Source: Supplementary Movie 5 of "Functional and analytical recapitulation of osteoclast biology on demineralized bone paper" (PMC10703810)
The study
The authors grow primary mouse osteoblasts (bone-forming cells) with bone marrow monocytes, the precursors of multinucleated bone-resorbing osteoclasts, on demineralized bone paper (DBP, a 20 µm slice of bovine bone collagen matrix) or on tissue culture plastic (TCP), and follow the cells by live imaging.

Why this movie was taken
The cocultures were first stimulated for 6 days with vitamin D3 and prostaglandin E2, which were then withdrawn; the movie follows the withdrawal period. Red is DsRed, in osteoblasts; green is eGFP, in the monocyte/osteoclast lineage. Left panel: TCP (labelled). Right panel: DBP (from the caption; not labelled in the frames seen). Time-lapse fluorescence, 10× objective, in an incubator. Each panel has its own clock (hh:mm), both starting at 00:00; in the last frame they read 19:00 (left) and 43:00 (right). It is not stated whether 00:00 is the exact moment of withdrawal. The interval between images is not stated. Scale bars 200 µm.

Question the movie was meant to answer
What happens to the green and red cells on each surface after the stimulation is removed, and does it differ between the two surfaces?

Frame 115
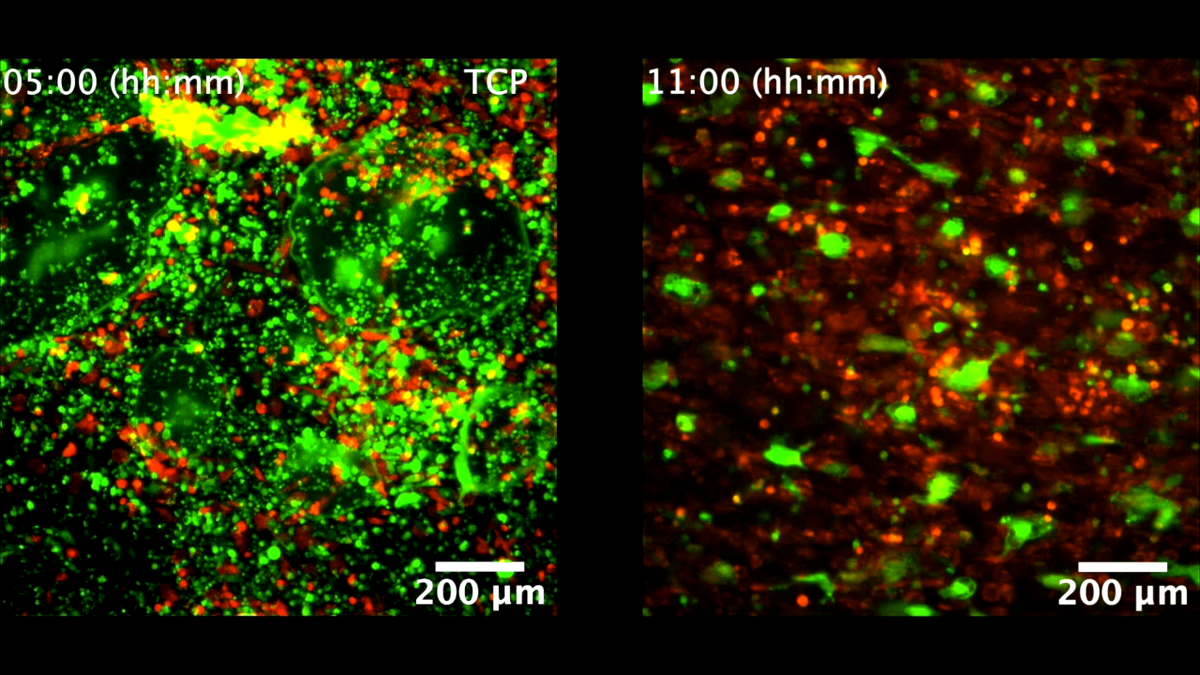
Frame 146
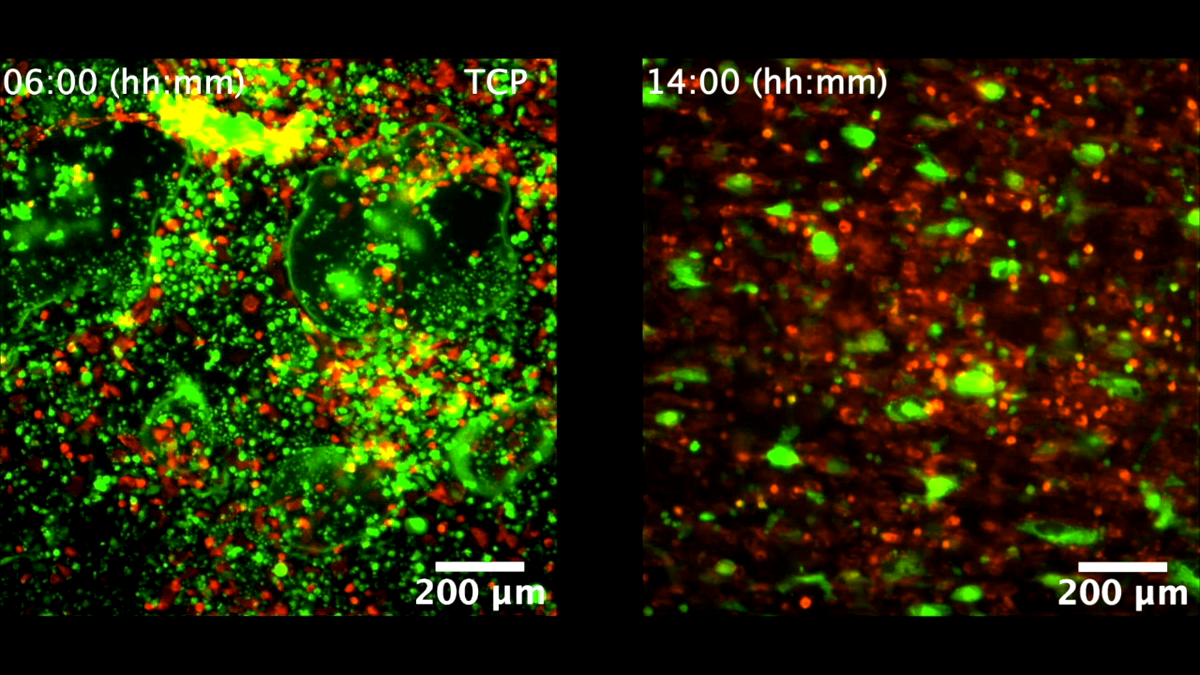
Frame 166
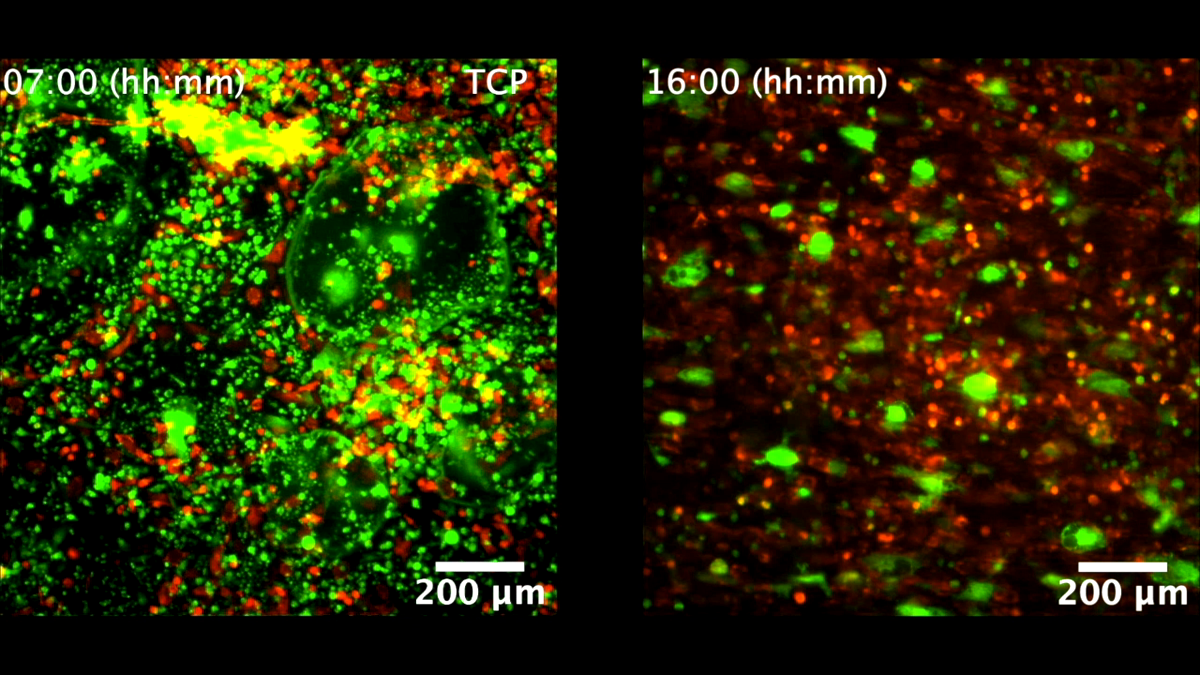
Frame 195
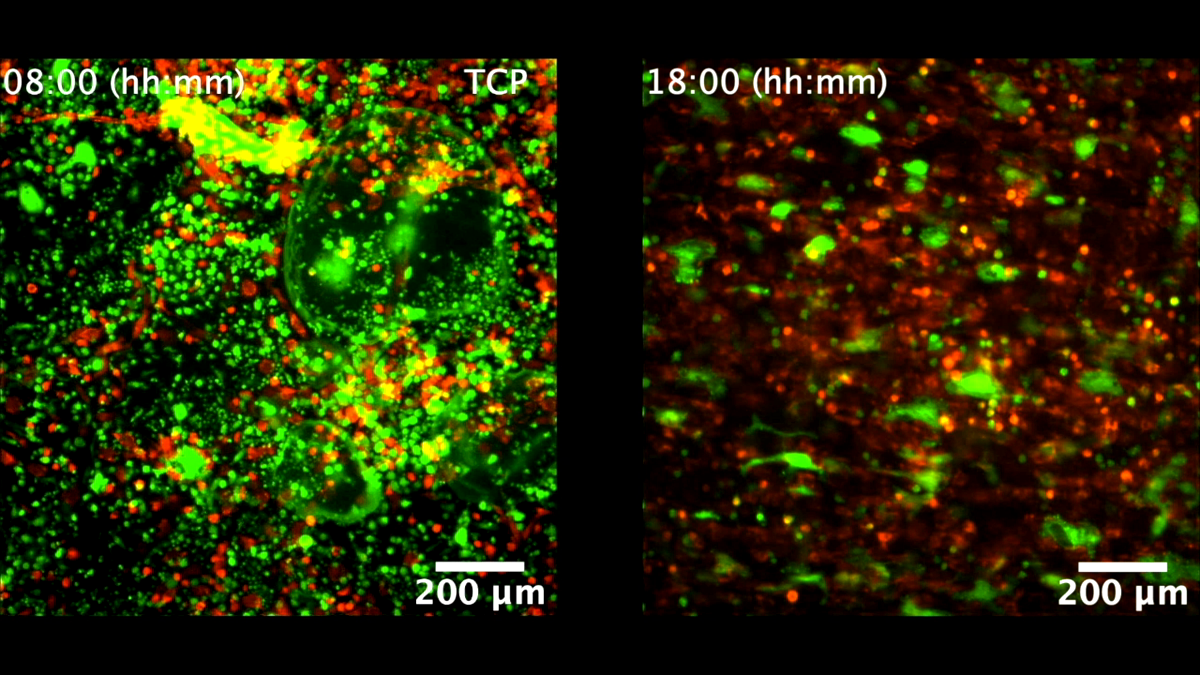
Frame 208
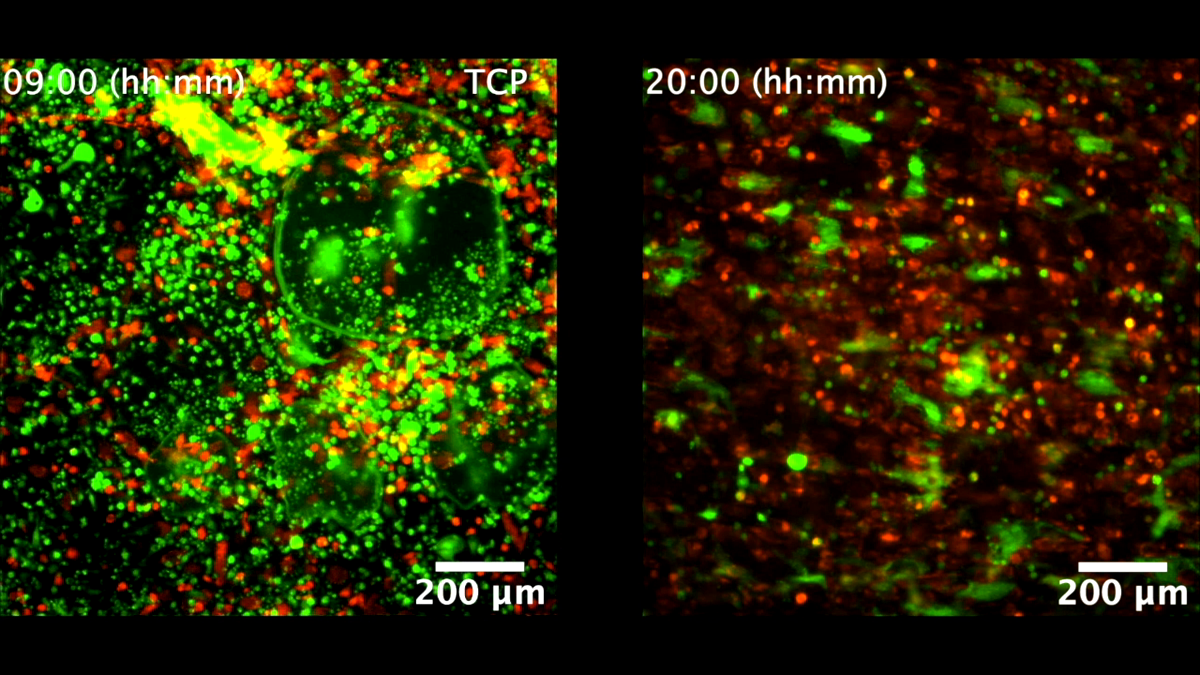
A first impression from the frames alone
One osteoclast-like cell apparently splits, and the pieces touch again without refusing. Seen: one eGFP body stretches, forms two bodies joined by a thread, and is separate by 13:00. Both pieces remodel for many hours, come into contact around 24:00-27:00, part, and one is gone by 33:00. Known: osteoclasts can split into osteomorphs. Inference: the pieces may have lost fusion competence once RANKL fell, so fission here would delay death rather than recycle cells. Two cells losing contact could look the same.

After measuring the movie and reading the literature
Bone-eating cell splits; its halves later approach
In one cell in one movie, after the bone-resorbing stimulus was removed, a large osteoclast-like body drew out into a dumbbell and split into two near-equal halves, which later came close without visibly rejoining and were then both lost from view, at about the time many other large cells were.

Three needed tests are missing or inconclusive: this cell has no nuclear or membrane label, the later contact cannot be told from optical blur, and nobody restored RANKL. Everything below concerns one cell in one movie.

Osteoclasts are built by fusion, and when their stimulus fades they may die or split. Did this cell split, and did its halves meet again and fail to rejoin?

The split is well supported. For ten hours there is one green body of about 6,700 µm2. At 10 h it is a dumbbell, at 11-12 h two lobes on a thinning strand, at 13 h two bodies of 547 and 510 px with 93% of the green, saturation allowing. The strand falls from 72% to 2% of peak in three hours. Drift and focus do not explain it. The one nuclear-stained parent in Movie 7 breaks the same way. Images are hourly, so the break itself is unseen.

The second meeting is open. At 24-27 h the halves approach to about 18 µm between firm edges. I first reported the bridge as weaker than any true thread; two of those values were measured to a wrong neighbour. Corrected, it is 21% of peak at 24 and 26 h, stronger than the true thread at 12 h (15%). Glow from the free edges alone reaches such levels in 8-23% of draws, and the same control fails to recognise the known 12 h thread (13%). So touching is neither shown nor excluded. No merged body appears at any hour.

The halves did not visibly outlive others. The left is rounded and beaded at 31-32 h and gone at 33 h; the right thins and is lost by 37 h at the panel edge, dead or departed. In automatic linking the two sisters last to 32 and 33 h, against a median of 31 h (range 21-43) for 13 other large objects. Which of those had split is unknown, so a delay is unsupported rather than disproved.

The source paper already plots fission rising after withdrawal with fusion near zero (Fig. 6D). The nearest other work, Jansen et al., describes strand-mediated fission and sisters that return and fuse again. McDonald et al. already proposed that RANKL blockade stops fusion and that splitting aids persistence. What is left is one possible, unresolved exception to sister re-fusion.

A decisive test: photoconvert one lobe before the strand breaks, label nuclei, image every 5 min, and restore RANKL in half the wells. Dye mixing on contact only with RANKL would show lost competence.

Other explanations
1. Two touching cells that parted, never one cytoplasm (about 12%). For: no membrane label, lobes at 9 h, two bright zones at times. Against: one body for 10 hourly images and a continuous strand (0.42 then 0.15) that thins and breaks as in Movie 7.
2. Mitosis (about 3%). For: near-equal halves. Against: no rounding first, about 6,700 µm2 body, strand for at least 2 h.
For the non-rejoining:
3. The halves never met. For: bridge within reach of blur (8-23%), 18 µm firm-edge gap, red signal in the gap. Against: bridge of 0.21 at 24 and 26 h is stronger than the true 12 h thread.
4. They met and parted without fusing, as osteoclasts often do; Jansen et al. describe short contacts before fusion. For: the same bridge values. Against: same blur problem. I put 3 and 4 about equal.
5. They met but had lost competence. For: fusion near zero in the culture. Against: 1 pair, no RANKL manipulation, contact unresolved. A special case of 4.
For the vanishing:
6. Bleaching, defocus or exit. For: panel green falls from 34 to 16; right piece reaches the edge. Against for the left piece: bright at 32 h, absent at 33 h, focus unchanged.

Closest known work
NEAREST: PMC3349023, Jansen et al. 2012 (opened at passages). Rabbit and mouse osteoclasts draw into compartments joined by thin strands that break; just-separated bodies could return and fuse again; some compartments held apoptotic nuclei. Same: strand-mediated split and return. Differs: mouse cells had RANKL, and the sisters there could re-fuse. Left as new: at most one pair in which return was not followed by visible fusion.
PMC10703810 (source; passages, Figs 6-7): same culture, fission up and fusion near zero after withdrawal; no daughter-by-daughter fate.
PMC7938889, McDonald et al. 2021 (passages): in mice, fission into osteomorphs and re-fusion; OPG:Fc 'suggests' inhibited fusion and osteomorph accumulation; proposes that splitting lets cells persist. The first reader's idea is already there, with persistence rather than loss.
PMC3397214, reply to Pavlos and Ng (read whole): fission within a few hours or less, as here.
PMC6221100 (passages): human osteoclast fusion types; tube or filopodium tips 6.7%. No fission found in the passages returned.
PMC4048669 (passages): fusion-partner heterogeneity; nothing on sisters in the passages returned.
PMC9718877: search listing only, not opened.

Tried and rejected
1. My first valley ratios for 24 and 26 h (0.09, 0.07) used a wrong object and are withdrawn; corrected to 0.21 and 0.21. The claim that the gap stays weaker than a true thread is withdrawn with them.
2. Blur control for the bridge: inconclusive, since it also fails to separate the known 12 h thread (13%) from blur. At 25-26 h the right piece is itself broken at threshold 120, so its gap is overstated and the blur percentage is too low for those hours.
3. Survival gain: none seen against 13 other objects.
4. Automatic split/merge survey: found the target split at 11 h, but many other events reverse within an hour or two (threshold flicker), so no event rate is drawn from it.
5. Positive control for fusion: in Movie 6 two marked bodies are one object from frame 120 in every frame sampled to 240. So lasting fusion is recognisable, but brief contact was not calibrated.
6. A dim green object beside the lower sister from about 16 h, parting at 25-26 h: overlapping cell or trailing lobe, unresolved. This makes the lower sister's area uncertain in that period.
7. The right piece reaching the left piece's remains at 32-35 h: position only; no claim of clearance is kept.

